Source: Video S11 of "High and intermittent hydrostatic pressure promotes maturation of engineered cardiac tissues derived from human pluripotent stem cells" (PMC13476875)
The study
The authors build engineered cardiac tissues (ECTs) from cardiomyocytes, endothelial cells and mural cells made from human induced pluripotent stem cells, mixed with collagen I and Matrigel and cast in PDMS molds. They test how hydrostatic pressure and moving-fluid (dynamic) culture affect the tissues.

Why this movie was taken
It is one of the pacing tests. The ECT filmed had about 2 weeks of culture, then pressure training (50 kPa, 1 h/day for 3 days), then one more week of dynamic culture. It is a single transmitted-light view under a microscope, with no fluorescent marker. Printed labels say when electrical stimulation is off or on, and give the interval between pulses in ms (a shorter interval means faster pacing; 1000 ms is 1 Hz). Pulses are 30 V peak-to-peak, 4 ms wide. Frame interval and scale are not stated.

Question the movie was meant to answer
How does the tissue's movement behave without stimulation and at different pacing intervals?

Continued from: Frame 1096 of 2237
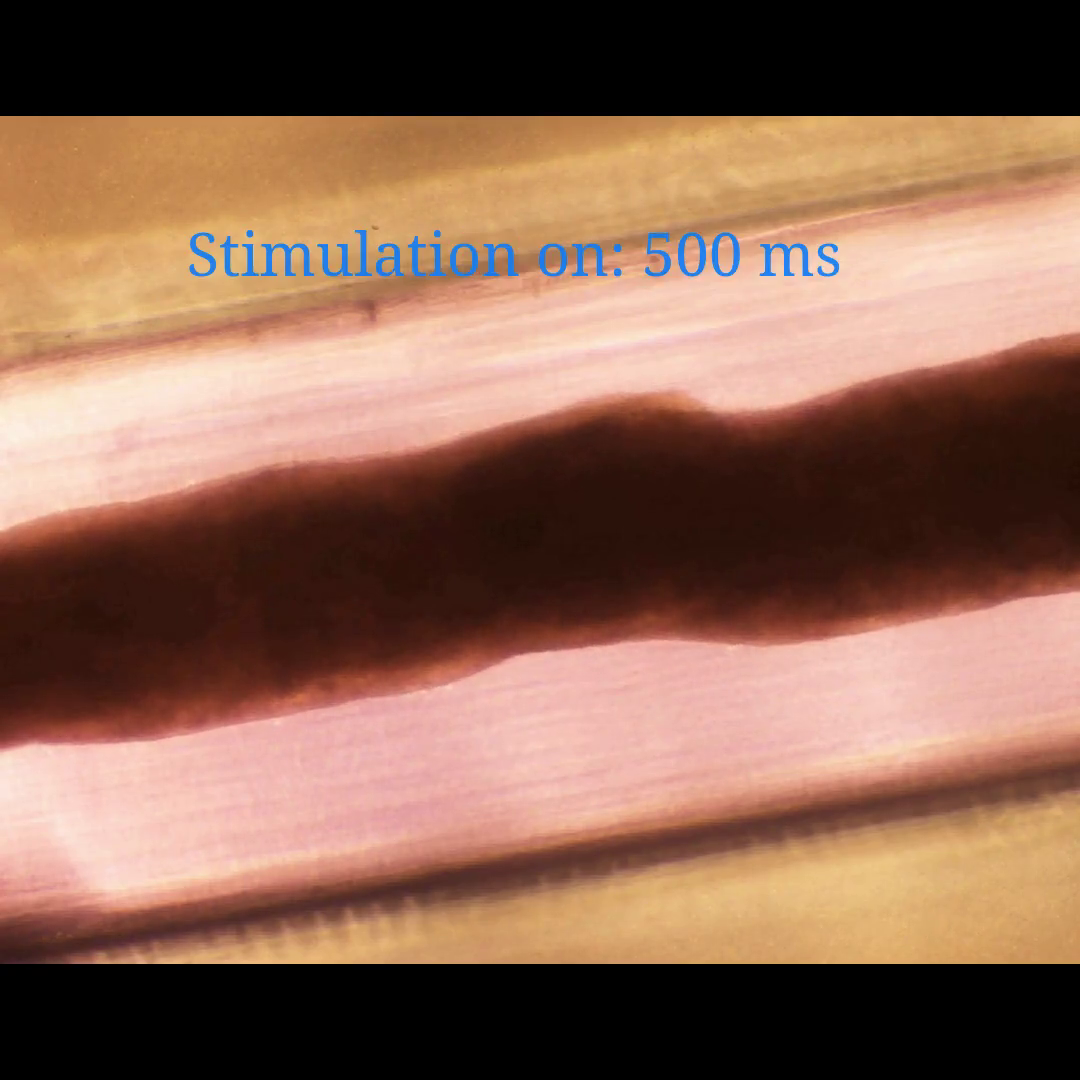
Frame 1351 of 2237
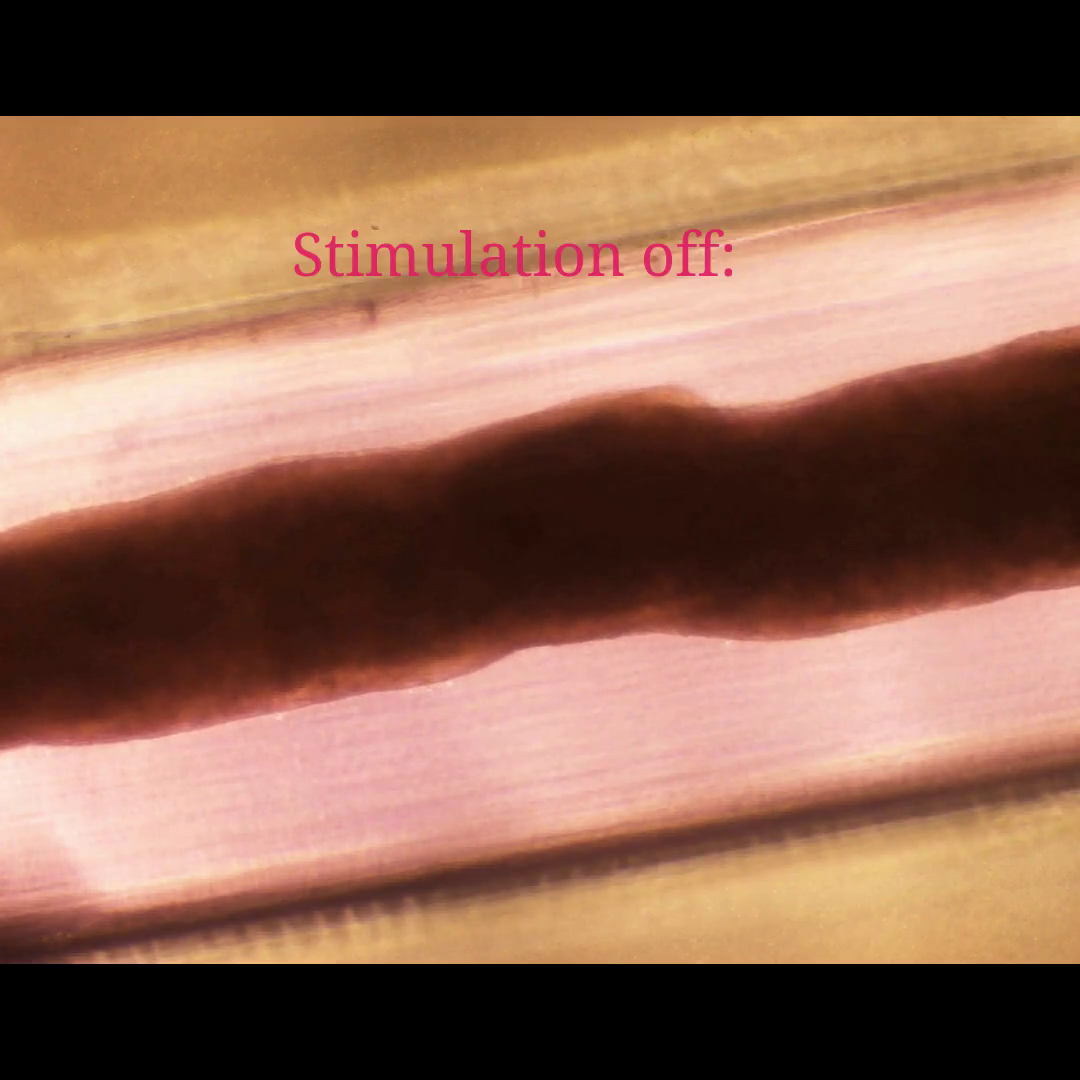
The cardiomyocytes follow the 500 ms pulses one for one. The cord contracts every 15 frames, continuing the 21- and 18-frame series in exact proportion to 700 and 600 ms. A 2:1 response would have appeared as about 30 frames between beats and does not occur. Some fifteen beats swing the cord away from its notched side by about 2.9% of its width, slightly farther than at 600 ms.

Relaxation is now almost, but not quite, complete within each cycle. At its low points the cord usually stops just short of rest, by less than a tenth of the stroke. After the last beat, near frame 1322, most of the return takes about ten frames and the final fraction creeps in over the next twenty or more. Slower late removal of calcium by SERCA and the sodium-calcium exchanger would explain this, though passive recoil of the matrix could add to it. Peak and low point have shifted outward together, so the stroke itself is about the same as at slower rates.

The cord is at rest now with stimulation off, so there is no contracture. Beating stopped about 28 frames before the label changed, again probably because the label lags the pulses.

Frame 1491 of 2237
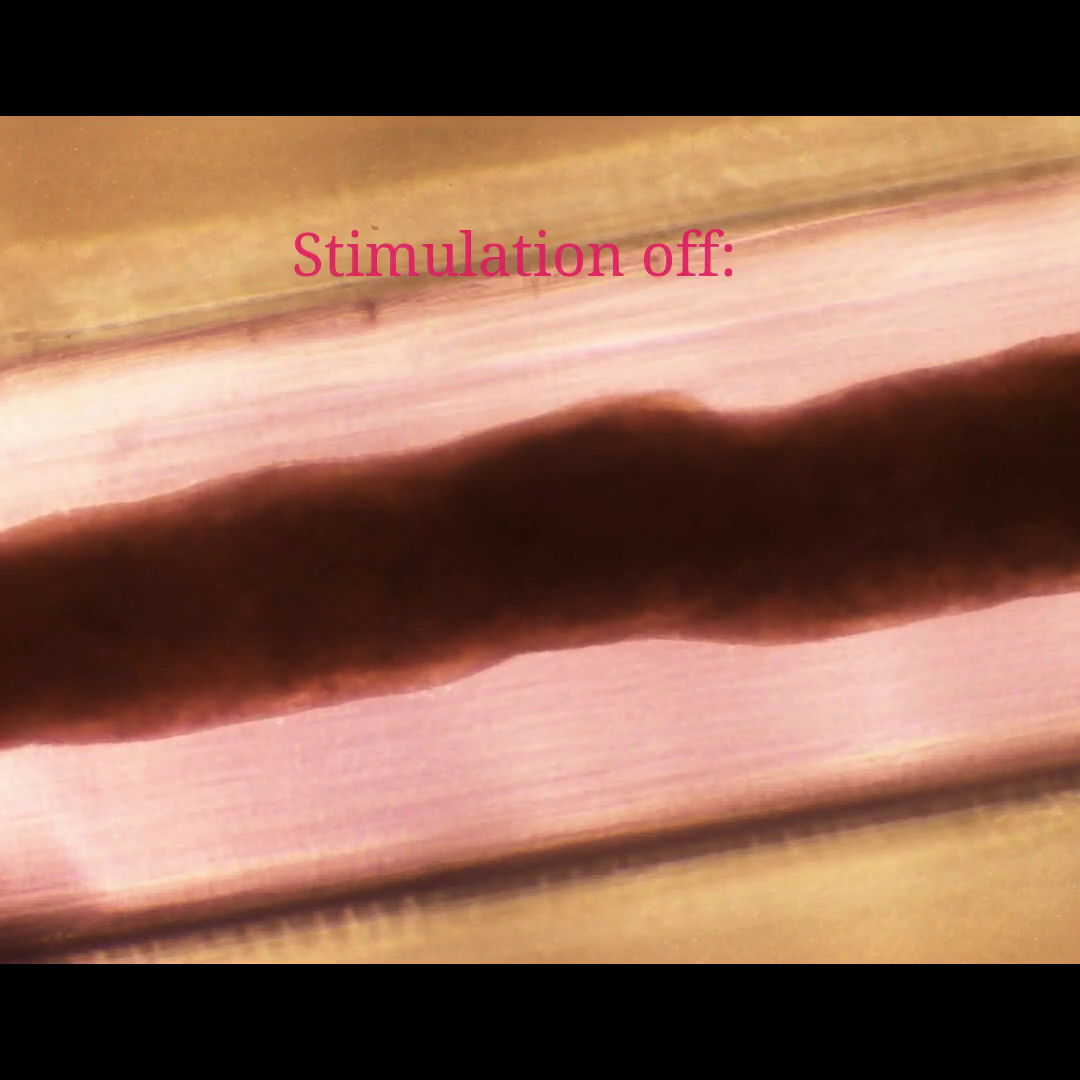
The cardiomyocytes go back to spontaneous beating after the 500 ms train, with complete relaxation between contractions. Two full-sized excursions away from the notched side peak near frames 1401 and 1433, while the trough walls stay fixed. As in earlier unpaced beats, the shoulder and the adjoining opposite half move first, with the tissue beyond the notch following within about four frames.

The first of these comes about 79 frames, or 2.6 s, after the last paced beat, longer than the roughly 72 and 55 frames after 600 and 700 ms. The pauses so far therefore lengthen with driving rate, as overdrive suppression predicts. The evidence is one pause per rate, and the spontaneous rhythm is uneven, with the second beat only 32 frames after the first.

Two more contractions follow near frames 1475 and 1491 while the label still reads off. They lie only about 15 frames apart, closer than any spontaneous pair, and the shoulder does not lead them. They are probably already driven by the next train, its pulses starting before the label changes, so the cord's displaced position now need not be spontaneous.

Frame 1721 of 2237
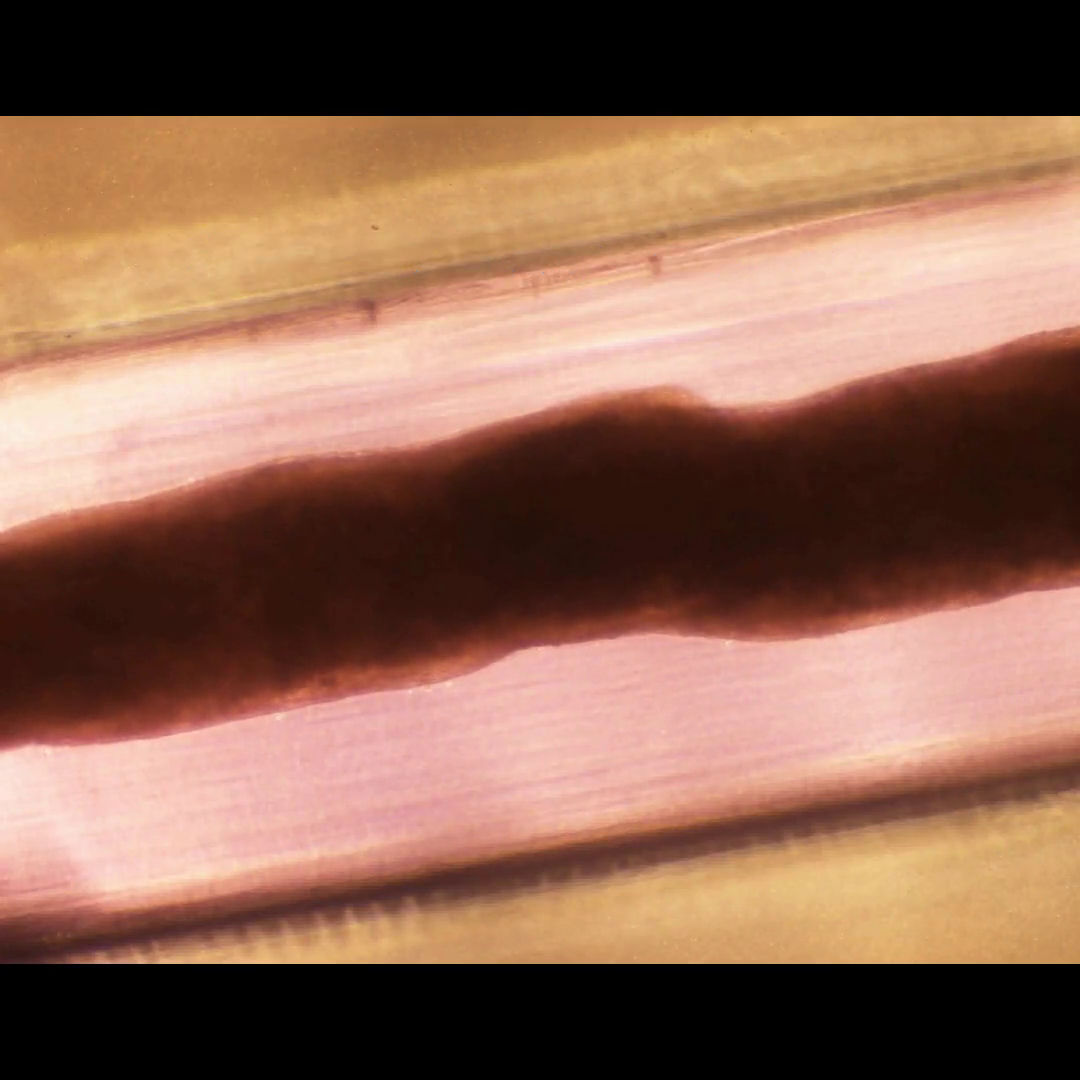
The cardiomyocytes follow the 400 ms pulses (150 per minute) one for one, but no longer relax fully between beats. The cord contracts every 12 frames, continuing the exact proportion to the pulse interval seen at 700, 600 and 500 ms; a 2:1 response would show as 24 frames. Peaks reach about 3.3% of the cord's width from rest, farther than at any slower rate, while the low points mostly stay 1–1.7% away. Both extremes have moved outward, so the visible stroke is about as large as before or slightly smaller.

A raised low point fits unfinished relaxation: SERCA and the sodium-calcium exchanger have too little time to clear calcium, so some crossbridges stay engaged. With only about three sampled positions per beat, a brief deeper trough could be missed. The recovery supports the reading, though: after the last beat, near frame 1694, the cord falls most of the way in about eight frames, then creeps toward rest over some fifty more, more slowly than after slower trains.

No pacing label is shown now, and the cord sits just short of its full resting position. The residual tension is therefore nearly gone, with no visible contracture.

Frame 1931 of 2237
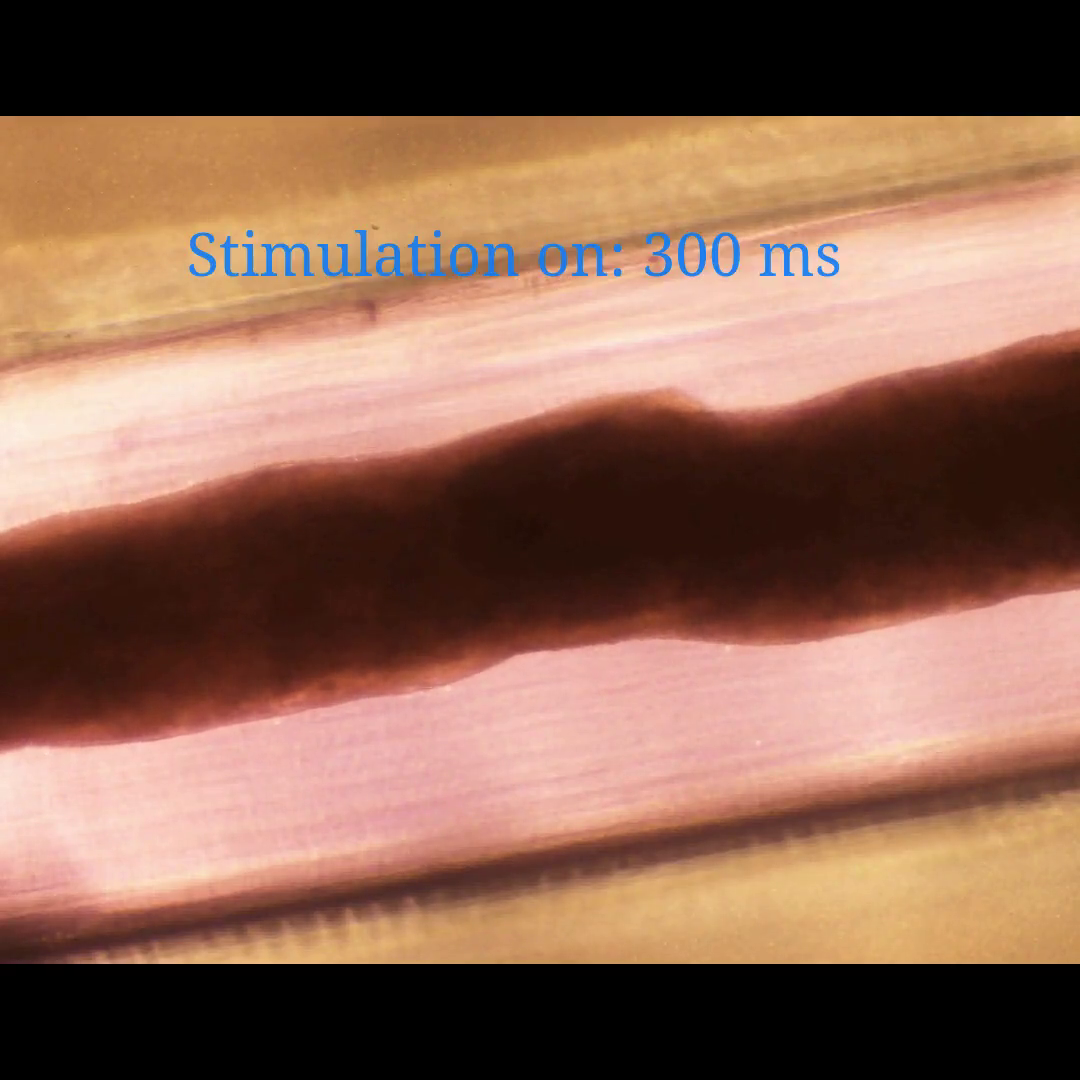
The cardiomyocytes go back to slow spontaneous beating after the 400 ms train. The cord rests on its notched side, then makes two full-sized contractions, peaking near frames 1803 and 1899, with complete relaxation after each while the trough walls stay fixed. The shoulder and the adjoining opposite half lead both, as in earlier unpaced beats. Pacemaking and contraction therefore survive 150 pulses per minute.

The first beat comes about 110 frames, or 3.7 s, after the last paced one, the longest pause so far. The pauses after 700, 600, 500 and 400 ms were about 55, 72, 79 and 110 frames, which supports overdrive suppression. In guinea-pig hearts faster pacing likewise lengthens the recovery beat (PMC4332283). Sodium loading and Na⁺/K⁺ pump current are the usual explanation but are not measured here. There is one pause per rate, and the next gap is also long, about 96 frames, so a general slowing over the recording remains possible.

Pacing is now set to 300 ms, 200 pulses per minute, and the cord is moving into a contraction that begins along nearly its whole length at once, so it is probably driven. In many iPSC-derived cardiomyocytes, action potentials last about this long, so missed or irregular beats are plausible.

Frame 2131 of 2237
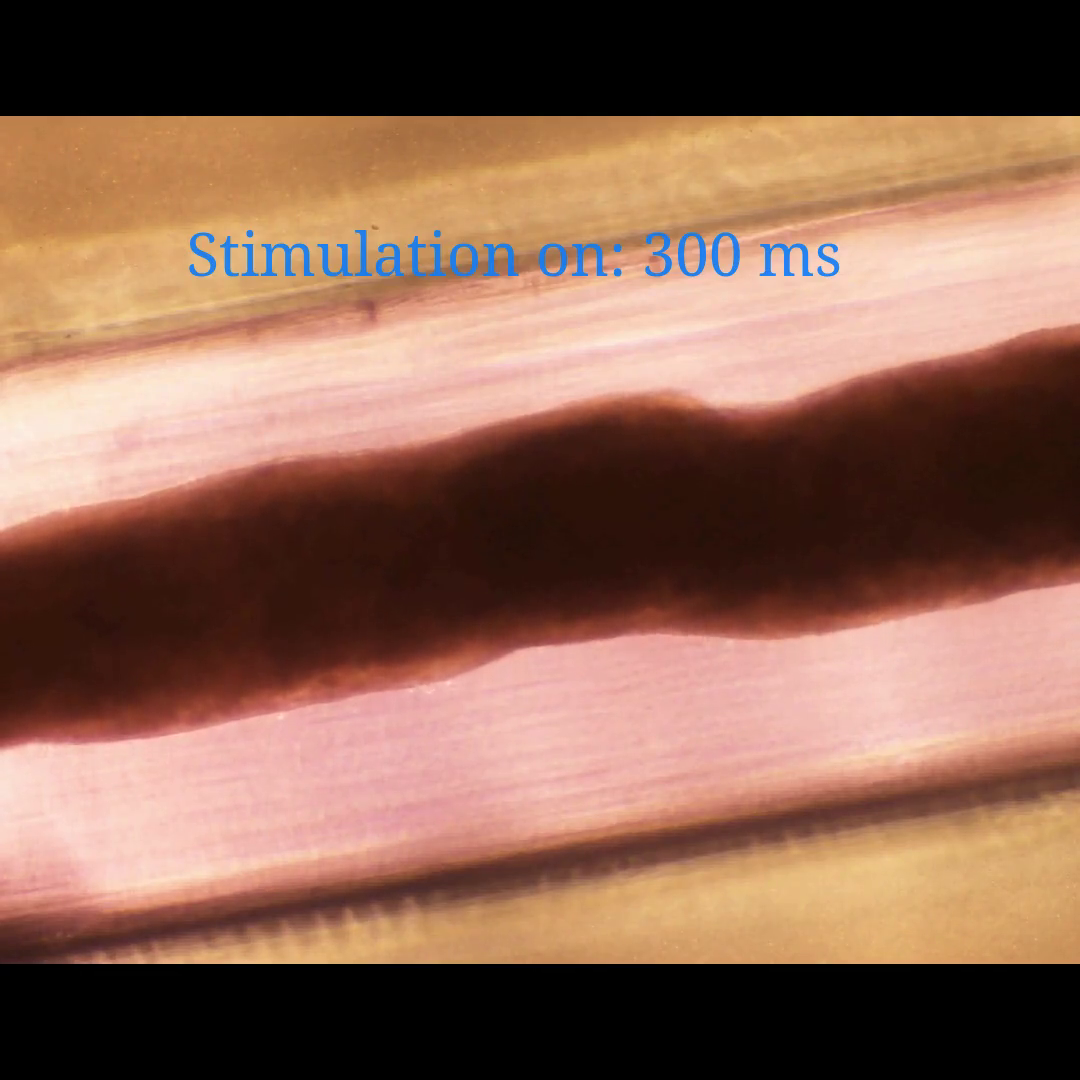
The cardiomyocytes respond to 300 ms pacing with much larger but irregular movements. The half beyond the notch often swings 4–6% of the cord's width from rest, and up to about 7%, at least twice as far as in unpaced beats. In some swings it comes all the way back to rest, or slightly past it. The opposite half joins in, and even its far end, nearly still until now, shifts back and forth. The trough walls stay fixed.

The opposite half carries a nine-frame rhythm, the value expected for one beat per pulse in the series of 21, 18, 15 and 12 frames. Early in the train it is mixed with slower components of about 11–13 frames; later it dominates there, while the half beyond the notch stays irregular. At least part of the tissue therefore probably follows the pulses, with some beats dropped, fused or alternating elsewhere. Samples only four frames apart cannot separate these.

Stronger beats from fuller calcium stores could enlarge the swings. A rise of force with rate marks mature human myocardium, whereas iPSC-derived cardiomyocyte monolayers often show a decline (PMC7511828). A loosely held cord struck again before it settles could also overswing mechanically. The cord is near rest now.

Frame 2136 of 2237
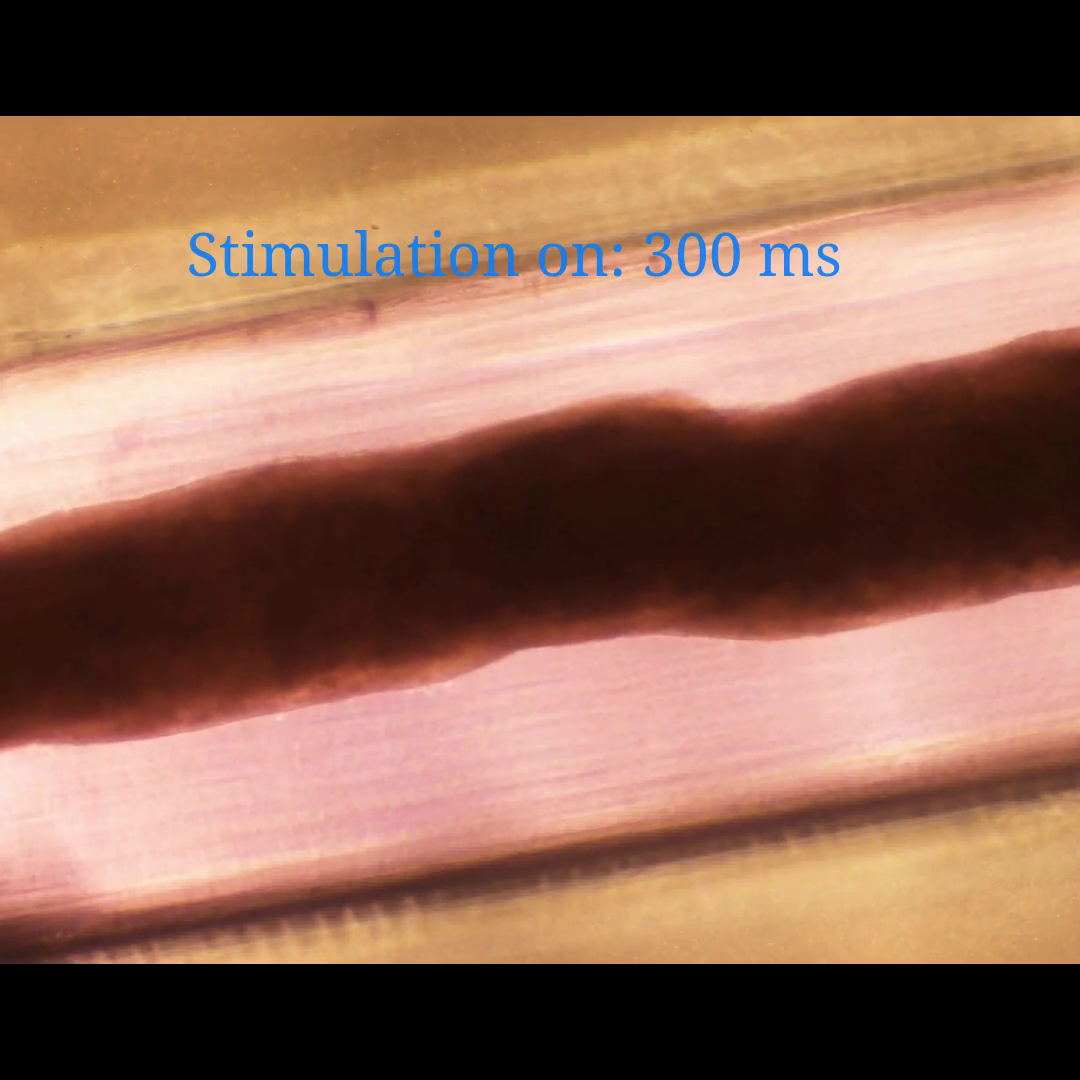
The cardiomyocytes complete one quick contraction and nearly full relaxation during 300 ms pacing. The cord's half beyond the notch swings about 5% of the cord's width away from the notched side and is almost back by the end, while the trough walls stay fixed. Starting from rest and returning takes about five frames, or under 0.2 s at 30 frames per second. Both margins move together with little change in width, so bending of the cord, probably driven by shortening along its axis, still accounts for the swing.

The opposite half takes part: the tissue next to the shoulder moves more than half as far, and even its distant end shifts and returns. That is a larger share of the cord than moved in the slower trains.

Such a brief swing suggests nearly synchronous force along the cord, as a field pulse should evoke, followed by rapid calcium removal by SERCA and the sodium-calcium exchanger. Elastic recoil of the stretched cord probably speeds the return, because relaxation here is faster than after slower paced beats. One beat cannot show whether every pulse is answered.

